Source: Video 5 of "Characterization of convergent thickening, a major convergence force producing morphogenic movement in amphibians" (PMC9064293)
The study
The authors ask which tissue movements and forces close the blastopore. They film whole embryos and isolated tissue explants, and measure shape change, tissue affinity, surface tension and force.

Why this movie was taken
It tests a patterning variant. Lithium treatment dorsoanteriorizes embryos, so that all sectors around the blastopore are dorsal in character. A 'giant' sandwich explant is the whole marginal zone of an embryo, cut open into a strip; two strips are pressed inner face to inner face and heal together. It contains the involuting marginal zone (IMZ; in the paper's giant explants the lower, generally less pigmented part) and the non-involuting marginal zone (NIMZ, above it). Single view, greyscale, no fluorescent marker; dark speckling is natural pigment. The movie starts at control stage 10+ (0.5 h after gastrulation onset), 3 min per frame; elapsed time is 15 h to the penultimate frame, and the final frame is at 17 h. A date and clock are printed sideways at the right edge of the first frame. Scale bar (white, top right) 1 mm.

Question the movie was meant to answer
How does the shape of this explant change over time, when, and does this differ between its regions?

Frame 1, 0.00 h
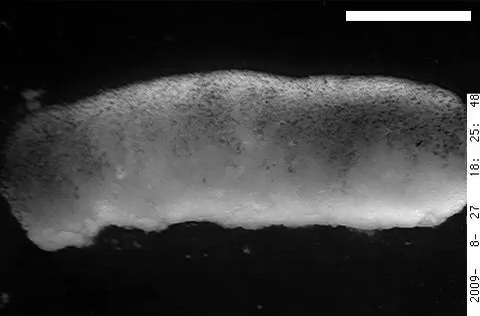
This strip is the whole ring of tissue that would encircle the blastopore, opened out and doubled, so its long axis corresponds to the embryo's circumference and its short axis runs from animal to vegetal. In the intact embryo, the IMZ rolls inside over the blastopore lip to form mainly mesoderm, while the NIMZ stays outside and contributes posterior neural tissue dorsally. From other work, marginal tissue can narrow by convergent thickening, piling up in depth, or by convergent extension, in which cells wedge between one another mediolaterally and lengthen the tissue across the strip. The latter is typically dorsal. Lithium inhibits GSK3 and stabilises β-catenin, giving the whole circumference dorsal identity; the sandwich asks what shape change this tissue generates by itself, without involution or the rest of the embryo.

At stage 10+ the explant is still a broad band, at least 3.7 mm long and about 1.2 mm high, with no obvious local constriction or outgrowth. The pale, largely unpigmented lower zone is mostly IMZ, and the speckled upper zone mostly NIMZ, with a gradual transition between them. The lower margin is uneven, probably from cutting, including a lobe at one end. A single still cannot show whether convergence has begun, and thickness is not visible in this view.

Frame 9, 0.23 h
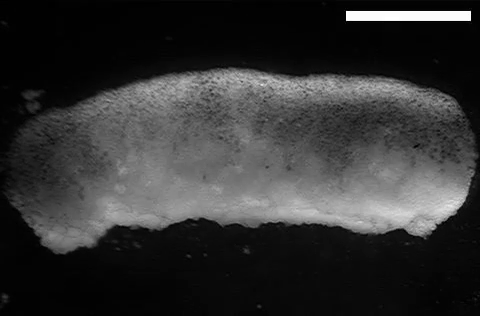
The vegetal, mostly IMZ margin is already shortening along the circumferential axis, while the NIMZ has barely changed. In 14 min the projections near the two ends of the lower edge move toward each other, from about 3.1 to 2.9 mm apart. The animal edge and the pigmented tissue beneath it stay almost in place, so the strip bows, with its ends turning vegetally and its lower edge becoming concave. The movement is steady and appears at both ends.

Mid-strip height is essentially unchanged, so this early narrowing has no matching animal-vegetal extension. The tissue may instead be thickening out of view, which would fit convergent thickening; in other work this precedes convergent extension. Wound contraction along the cut edge, bottle-cell contraction if those cells were included, or rounding of the fresh explant could also contribute. Persistence and spread into the IMZ would favour active convergence over a brief healing response.

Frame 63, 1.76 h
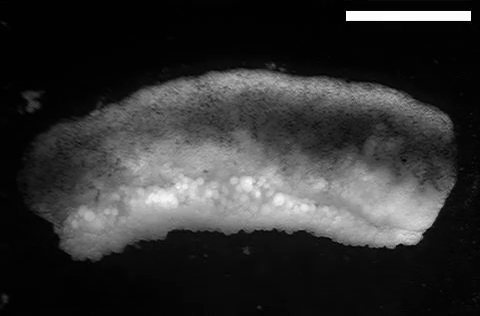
The vegetal, mostly IMZ half keeps shortening around the circumference, without clear animal-vegetal extension. The projections near the ends of its lower edge draw in from about 2.9 to 2.5 mm apart, while mid-strip height stays near 1.3 mm. The NIMZ narrows too, but only by about 5%, so the whole strip (about 3.8 to 3.5 mm) bows more deeply. The explant's visible face shrinks by about 6%. Although depth is not visible, this loss fits convergent thickening, the expected early behaviour of the whole IMZ in normal giant explants (PMC5896886). Its persistence for 1.5 h, after the cut edge has smoothed and the small notch near one end has closed, argues against wound closure alone; the slower pace suggests rounding contributed to the first quick movement.

Large, pale, rounded cells emerge just above the vegetal rim, first at mid-strip by 0.5 h, then along most of its length by 1 h. They are probably yolky endodermal cells crowded outward as tissue beneath converges, although curling of the rim or loosening of surface cells could also expose them. The pigmented NIMZ shows no local constriction or outgrowth.

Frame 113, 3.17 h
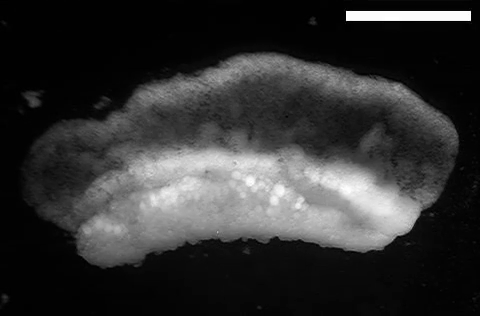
The explant now begins to lengthen along the animal-vegetal axis, mainly in the central NIMZ, while the IMZ goes on converging. Mid-strip height rises from about 1.3 to 1.5 mm, and roughly three quarters of that gain lies in the pigmented zone. The projections on the vegetal edge draw in from about 2.5 to 2.2 mm apart, yet the NIMZ keeps its breadth near 3.5 mm. A step therefore forms at both ends where the regions meet, with the NIMZ overhanging the narrower IMZ.

Pigment marks in the central NIMZ move apart along the animal-vegetal axis by about 15% without drawing together around the circumference, so this first lengthening is not convergent extension. The tissue is probably thinning as it spreads; in other work, radial intercalation thins and spreads tissue in this way (PMC4865533), although flattening of a curved sheet would look similar. The border with the IMZ hardly moves, so the IMZ is not yet pushing the NIMZ animalward. The scalloped animal edge and the lobe at one end suggest buckling. The IMZ forms a raised ridge bordering a groove, consistent with tissue piling up in depth, though folding could look similar. Fewer large pale cells remain exposed, so some have probably been covered or reincorporated.

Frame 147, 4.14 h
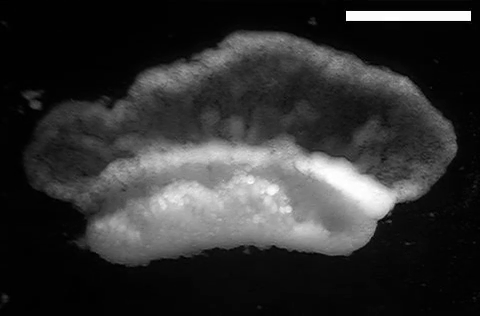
Convergence and animal-vegetal extension now proceed together in the IMZ, which supports convergent extension as an active contribution. The pale zone narrows from about 2.7 to 2.5 mm while mid-strip height rises from about 1.5 to 1.7 mm, steadily and somewhat faster than before. Both regions contribute: the central pigmented NIMZ and the pale zone each gain roughly 0.1 mm. The NIMZ still spans about 3.5 mm, so its flanks overhang the IMZ more, and the notch beside its end lobe deepens.

Within the IMZ, a smooth grey band widens between the raised ridge and the large pale cells, most strongly toward one end. This is probably extending mesoderm carrying the yolky cells vegetally relative to the ridge, although an opening fold or retreat of the covering layer could expose it too. The ridge becomes compact and sharply bordered against the NIMZ, as expected if convergence is still piling tissue up. Cell intercalation itself cannot be resolved.

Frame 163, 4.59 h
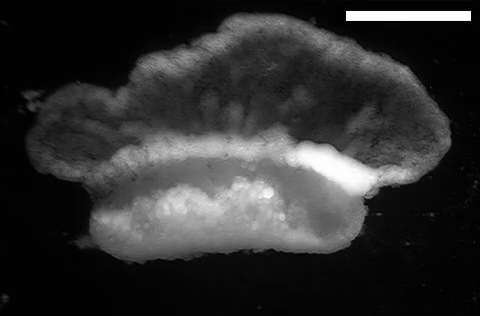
The IMZ's convergent extension speeds up, with its extension now spreading across most of its breadth, while the NIMZ lengthens at least as much. The pale zone narrows from about 2.5 to 2.3 mm while mid-strip height rises from about 1.7 to 1.9 mm in under half an hour, the NIMZ gaining slightly more of that height than the IMZ. The ridge between them moves animalward only about a third as far as the animal edge, so the IMZ's lengthening probably pushes the NIMZ along for that third, and the rest is the NIMZ's own extension. Its overall breadth falls only slightly, to about 3.4 mm, so thinning of the sheet probably still contributes more than convergence there.

The smooth grey band, probably mesoderm, widens at mid-strip too, separating the ridge further from the yolky cells. The ridge's brightest segment shortens by about 0.1 mm and a waist begins to form at both ends beneath the NIMZ, suggesting strong convergence near the IMZ–NIMZ boundary. The vegetal rim flattens as its middle advances, reversing the early bowing; extension greatest near the midline would do this, though relaxation of rim tension could contribute.

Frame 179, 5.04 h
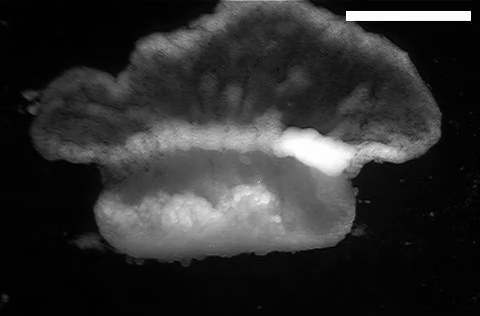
The IMZ keeps converging and extending at about the same rate, and the NIMZ begins to lose breadth clearly. The pale zone narrows from about 2.2 to 2.1 mm, while at mid-strip it lengthens by nearly 0.1 mm below the ridge. The waist under the NIMZ deepens to about 2.0 mm, so convergence is now strongest near the IMZ-NIMZ boundary. The bright ridge segment there shortens from about 0.8 to 0.7 mm and its animal border becomes scalloped, suggesting compression and buckling.

The vegetal rim hardly moves, so the IMZ's extension carries the ridge, NIMZ and end lobe animalward. The NIMZ also keeps lengthening itself: its central pale patches move animalward about twice as far as the ridge, and the tissue between them stretches from about 0.36 to 0.43 mm. Its top now leaves the field, so total length can no longer be measured. It narrows from about 3.4 to 3.3 mm, either through its own intercalation or because the IMZ pulls it inward. The grey band, probably mesoderm, widens as the yolky cells move toward the rim.

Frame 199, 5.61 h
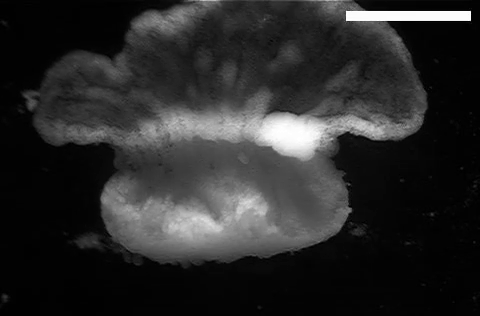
The IMZ keeps converging and extending without a pause, most strongly at the waist where it meets the NIMZ. The waist tightens from about 2.0 to 1.8 mm, while the broadest part of the IMZ narrows only from about 2.1 to 2.0 mm, giving it a bulb shape. At mid-strip the IMZ lengthens by a little over 0.1 mm below the ridge, mostly as widening of the grey, probable mesoderm. The vegetal rim bows outward slightly as its middle advances.

The brightest ridge segment shortens by about 0.1 mm and rounds up, and a small knob emerges beside it at the waist, probably tissue squeezed or folded outward by convergence.

The NIMZ narrows from about 3.3 to 3.15 mm, and its pale patches draw together by about 5% while again moving animalward about twice as far as the ridge. The lower central NIMZ between ridge and patches thus lengthens from about 0.43 to 0.53 mm, far more in proportion than it narrows. Some intercalation within the NIMZ is likely, but thinning of the sheet or traction from the narrowing waist could supply much of this stretch.

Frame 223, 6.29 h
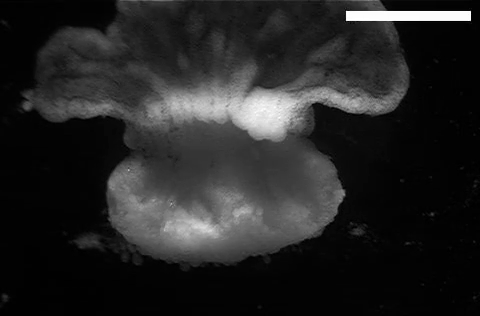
The explant keeps converging and extending without a pause, and convergence stays strongest where the IMZ meets the NIMZ. This waist tightens from about 1.8 to 1.5 mm, while the broadest part of the IMZ narrows only from about 2.0 to 1.9 mm. The IMZ lengthens by another 0.15 mm or so below the ridge. Its vegetal rim stays almost in place, so this growth again carries the NIMZ animalward.

The ridge outside its brightest segment now shortens clearly and develops furrows running animal-vegetally, as expected if its surface is buckling under circumferential compression. The knob beside it persists, and a smaller bulge appears at the opposite side of the waist, again probably squeezed or folded outward.

The NIMZ narrows from about 3.15 to 3.0 mm. Its central pale patches lengthen and fan out from the waist, moving animalward somewhat faster than the ridge. This strengthens the case for convergent extension in the lower NIMZ, although the narrowing waist could also draw this tissue inward passively.

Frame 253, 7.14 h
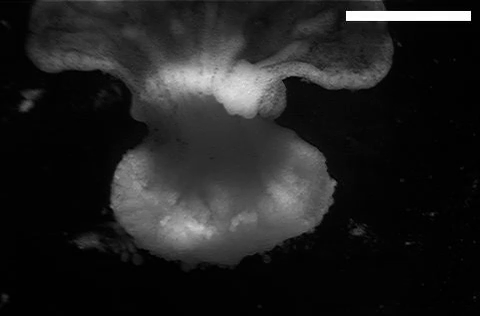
The upper IMZ keeps converging and extending, drawing out a neck between the NIMZ and the broad vegetal end. The waist at the level of the knob tightens from about 1.5 to 1.25 mm, and its narrowest part now lies just below the ridge, at about 1.05 mm. The IMZ lengthens by about 0.2 mm there, mainly through the grey, probable mesodermal band.

The bulb narrows only from about 1.9 to 1.8 mm, and its pale cells now form a horseshoe around the grey tissue. In other work, endoderm and leading head mesoderm do not drive convergent extension, so such cells may hold the vegetal end broad.

The ridge shortens in both its bright and furrowed segments, by about 0.2 mm in all. The NIMZ narrows only slightly, to about 2.95 mm. The flank carrying the end lobe swings animalward almost twice as far as the ridge moves, while the other flank roughly keeps pace, so uneven NIMZ extension or passive pivoting about the neck could both contribute.

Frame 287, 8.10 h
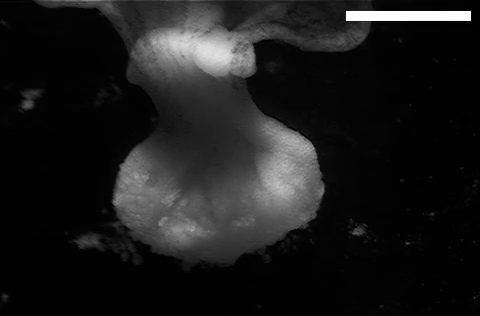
The upper IMZ keeps converging and extending, now somewhat faster, and becomes a true stalk between the NIMZ and the vegetal bulb. The neck narrows from about 1.05 to 0.8 mm while the IMZ lengthens by about 0.3 mm below the ridge. The vegetal rim stays put, so the ridge and NIMZ are again carried animalward, and also sideways by about 0.2 mm as the stalk tilts. Its smooth grey core, probably notochord- and somite-forming mesoderm, is the likely motor, although intercalation remains unresolved.

The bulb narrows less in proportion, from about 1.8 to 1.7 mm. The grey tissue tapers between its pale arms, consistent with convergence spreading into the upper bulb while yolky cells keep the end broad.

The bright ridge segment shortens by another 0.1 mm or so, and the knob beside it becomes smaller and more densely pigmented, suggesting continued compression. The flank beside the knob keeps pace with the ridge, while the opposite one swings farther animalward. Most of the NIMZ now lies outside the field, so its own convergence cannot be judged.

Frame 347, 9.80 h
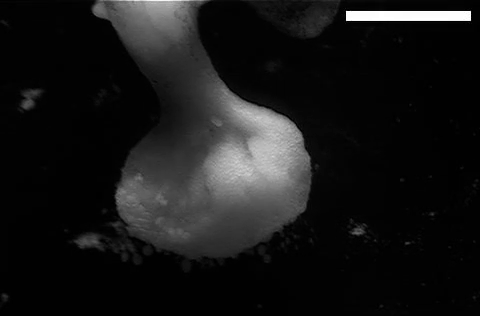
The IMZ's convergent extension continues without a pause, and the neck becomes a slender, tilted stalk. Its narrowest part, at the stalk's base, tightens from about 0.8 to 0.5 mm across, while the small bulge at the old IMZ-NIMZ waist travels about 0.5 mm farther from the bulb. The vegetal rim barely moves, so lengthening again carries the NIMZ away.

The ridge narrows too, from about 1.0 to 0.7 mm or less, and by about 9 h its knob has flattened into a smooth stalk flank. Boundary tissue once piled up is therefore probably being drawn into the extending axis.

The bulb narrows only from about 1.7 to 1.55 mm. One pale arm develops a cleft and a second lobe beside it that swells toward the midline, probably as converging mesoderm folds or bulges passive, yolky tissue.

The visible NIMZ flank moves inward but lags well behind the ridge, suggesting that it trails or pivots passively; most of the NIMZ remains out of view.

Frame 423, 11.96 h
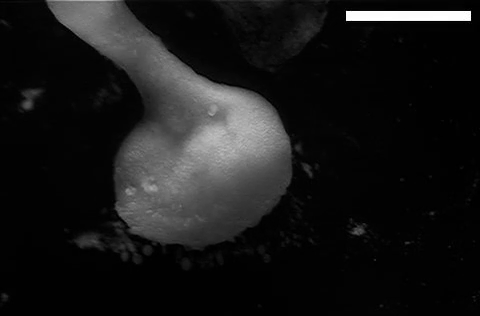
The IMZ continues to converge, and probably to extend, but more slowly than before. The stalk's narrowest part tightens from about 0.5 to 0.37 mm in 2.2 h, and the small bulge beside it passes out of view. The stalk leans farther over, so some displacement is tilting, and its total elongation can no longer be measured.

The bulb narrows steadily from about 1.55 to 1.4 mm. Its vegetal rim and the side carrying the cleft retreat slightly, leaving shed cells behind. The cleft shortens, the lobes beside it merge, and pale granular tissue extends across the bulb, confining the grey tissue largely to a wedge at the stalk's base. Mesoderm is probably being drawn into the axis as passive yolky tissue closes over it. Surface-tension rounding could also compact the bulb and smooth its lobes.

The visible NIMZ flank swings inward and about 0.25 mm toward the bulb, despite the stalk's growth. This favours pivoting of trailing tissue, although local NIMZ shape change remains possible out of view.

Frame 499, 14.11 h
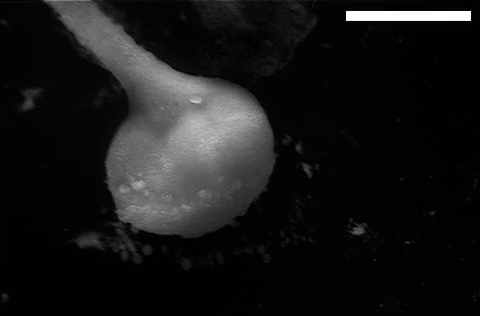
The IMZ's convergence is slowing further, and the bulb is now close to a stable shape. The visible stalk narrows from about 0.37 to 0.3 mm and becomes nearly even in width where it leaves the field, as the broader segment there thins or moves out of view. This fits remaining intercalation in an almost fully converged mesodermal axis, but elongation cannot be measured.

The bulb narrows only from about 1.4 to 1.35 mm, less than in the previous interval. Its surface cells shift together toward the stalk by about 0.1 mm, keeping nearly the same spacing, and its rim pulls away from the shed cells, which stay put. The bulb is therefore mostly being dragged or pivoted, while the grey wedge persists at the stalk's base.

More pale, rounded cells emerge just above the vegetal rim from about 13 h, probably yolky endoderm loosening or being squeezed out. The stalk's flanks also roughen and gain a dim, ragged fringe from about 13.7 h, probably loosened surface cells. The NIMZ flank swings about 0.3 mm farther toward the bulb, mostly before 12.6 h, and reaches its shoulder, consistent with pivoting of trailing tissue.

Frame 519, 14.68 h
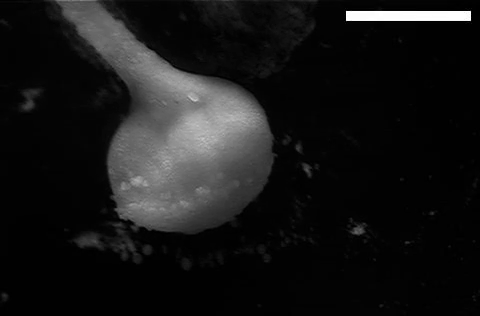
The IMZ is close to its final shape, with no measurable further convergence in the stalk and almost none in the bulb. The stalk stays about 0.3 mm wide. Where it leaves the field it shifts sideways by about 0.06 mm while its base hardly moves, so it is pivoting rather than thinning. The bulb stays near 1.35 mm.

The vegetal rim and the bulb's surface cells creep only about 0.03 to 0.04 mm while shed cells stay put, so the bulb is still mainly being dragged or pivoted. Small surface marks in the grey wedge at the stalk's base shift by a similar amount, about 0.03 mm, so they give no sign that probable mesoderm is flowing from the bulb into the axis. The pale yolky cells keep their spacing, and the visible NIMZ flank moves by no more than the bulb does.

The dim, ragged fringe along the stalk widens. The axis is probably losing loose surface cells as its shape change ends, although dimly lit tissue beneath the stalk could look similar.

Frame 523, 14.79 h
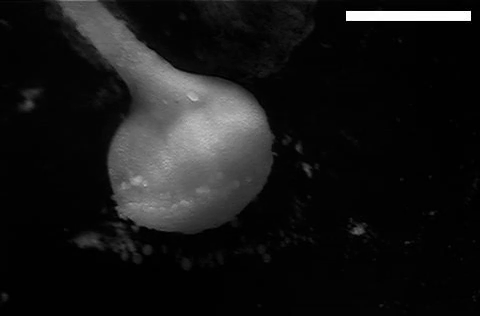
The explant does not visibly change shape over these few minutes. The IMZ's convergent extension is therefore at or near its end, or too slow to register over so short a time. The bulb stays near 1.35 mm, and the stalk keeps its width and, within about 0.02 mm, its position. The vegetal rim, the yolky cells above it and the visible NIMZ flank stay in place to within about 0.01 mm.

The marks at the stalk's base also move by no more than about 0.01 mm, so no flow of mesoderm from bulb to axis is detectable, though the interval is too short to exclude slow flow. The pale cells near the rim keep their positions and spacing.

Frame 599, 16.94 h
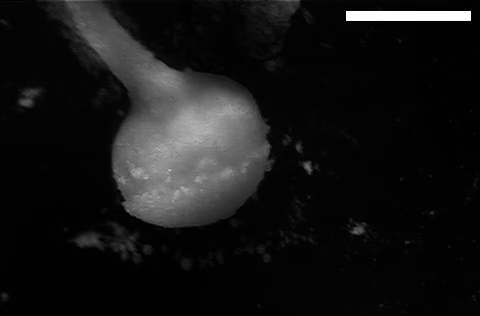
The IMZ is essentially at its final shape, a slender axis with a broad vegetal bulb, and only slow residual change remains. The bulb narrows by about 0.05 mm, to about 1.3 mm, and its rim creeps about 0.05 mm toward the stalk, while the stalk keeps its width of about 0.3 mm. The stalk's base stays nearly in place, so the bulb shortens slightly, through rounding or slow feeding of tissue into the axis.

Pale, probably yolky cells become more numerous and prominent above the rim, and the bulb's side roughens. Endodermal cells are probably loosening as the bulb compacts, or its surface is deteriorating. The ragged fringe along the stalk persists, again suggesting loss of surface cells.

The NIMZ flank swings steadily toward the stalk, by about 0.25 mm, and leaves a small cluster of cells or debris behind. It is therefore still moving when the bulb has almost stopped, probably because the unseen distal axis and NIMZ continue to bend or pivot. The distinct oval mark at the stalk's base vanishes abruptly soon after 15 h, so it was probably a loose cell or debris.

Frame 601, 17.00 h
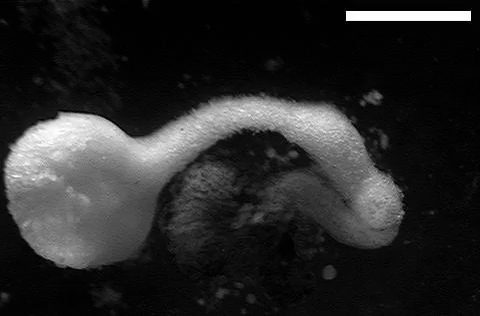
The final frame reveals the outcome: convergent extension has turned the IMZ band into a long, slender axis joined to a compact vegetal bulb. The explant lies in a new position, almost certainly moved by the experimenter to bring the axis into view, so the displacement and rotation are not growth. From bulb to distal bend the stalk measures about 2.3 mm along its curve, and it is about 0.25 to 0.3 mm wide at its middle, whereas the whole strip began about 1.2 mm high and at least 3.7 mm around. The bulb is still about 1.25 mm across, with pale cells on its surface, consistent with non-extending endoderm and head mesoderm.

The axis ends in a rounded, speckled swelling. A dimmer, narrow limb, about 1.3 mm long, folds back beneath it toward mottled tissue beside the bulb, probably NIMZ that has also elongated, although depth and overlap hide the boundary.

This frame follows a gap of about 2 h, and most of the axis lay outside the field before it, so when the hidden length arose is unknown.

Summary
Lithium gives this whole marginal zone dorsal character, and the isolated strip reshapes itself without involution or the rest of the embryo. Times are frame labels, about 13% too long before the final 2 h gap.

From the start to about 1.8 h, the vegetal, mostly IMZ edge shortened circumferentially without lengthening, and the explant's visible face shrank by about 6%. This fits convergent thickening, although depth was not visible and early rounding probably contributed. Animal-vegetal lengthening began between 1.8 and 3.2 h, first and mostly in the central NIMZ, which stretched without narrowing and so was probably thinning. By 4.1 h the IMZ was converging and extending together, probably through mediolateral intercalation in mesoderm. A pale ridge formed near the IMZ-NIMZ boundary and shortened as a waist appeared beneath the NIMZ (4.6-6.3 h). The upper IMZ became a neck by 7.1 h and a slender stalk by 9.8 h, carrying the NIMZ away. Visible narrowing slowed after about 10 h and was nearly finished by about 14 h. The last frame reveals an axis about 2.3 mm long and 0.3 mm wide, ending vegetally in a broad bulb.

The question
The movie answers partly: clearly for IMZ shape, incompletely for the NIMZ and for mechanism. The IMZ converges first (0-1.8 h), then converges and extends (from about 3 h), most strongly at its upper part. Its vegetal end narrows but stays broad. The NIMZ narrows slightly at first (about 5% by 1.8 h), then lengthens centrally at nearly constant breadth until about 4.5 h, and then narrows from about 3.4 to 2.95 mm by 7.1 h while its lower centre goes on lengthening. The 0, 1.76, 4.14, 7.14 and 14.11 h frames show the sequence, and 17 h shows the outcome. Thickness and cell intercalation are unseen, the upper NIMZ leaves the field from about 5 h, and the final reposition and time gap hide when the axis reached its full length.

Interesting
1. The ridge near the IMZ-NIMZ boundary shortens, furrows, then joins the stalk (3-10 h). In normal giant explants, a thick zone still undergoing convergent thickening borders the narrowing, extending zone, and feeds cells into it (PMC5896886). This ridge may be that zone, or a passive buckle. Shape change: confident; identity: low to moderate. Optical sections and photoconverted ridge cells would distinguish these.

2. The vegetal bulb stays about 1.25 mm wide beside a 0.3 mm stalk. The study's normal giants show no such neck and bulb while their vegetal end is in view, so lithium may enlarge non-extending anterior tissue. Prechordal mesoderm is reported to migrate rather than converge and extend (PMC5318956); yolky endoderm may add to it, and surface tension may round both. Boundary: confident; identity: moderate. Stain for sox17, gsc and a notochord marker; remove the vegetal rim at the start and see whether the stalk reaches the end.

3. The NIMZ lengthens before it narrows much, whereas the IMZ narrows before it lengthens. NIMZ spreading at constant breadth suggests thinning, and its later narrowing may be partly pulled by the waist. In the study's explants of NIMZ alone or IMZ alone, NIMZ shortened circumferentially by roughly a sixth and IMZ by about half, which fits some dependence on the IMZ. Order: fairly confident; cause: uncertain. Separate the regions in lithium-treated explants, or block planar cell polarity signalling in the IMZ alone, while tracking labelled NIMZ cells and thickness in a wider field.

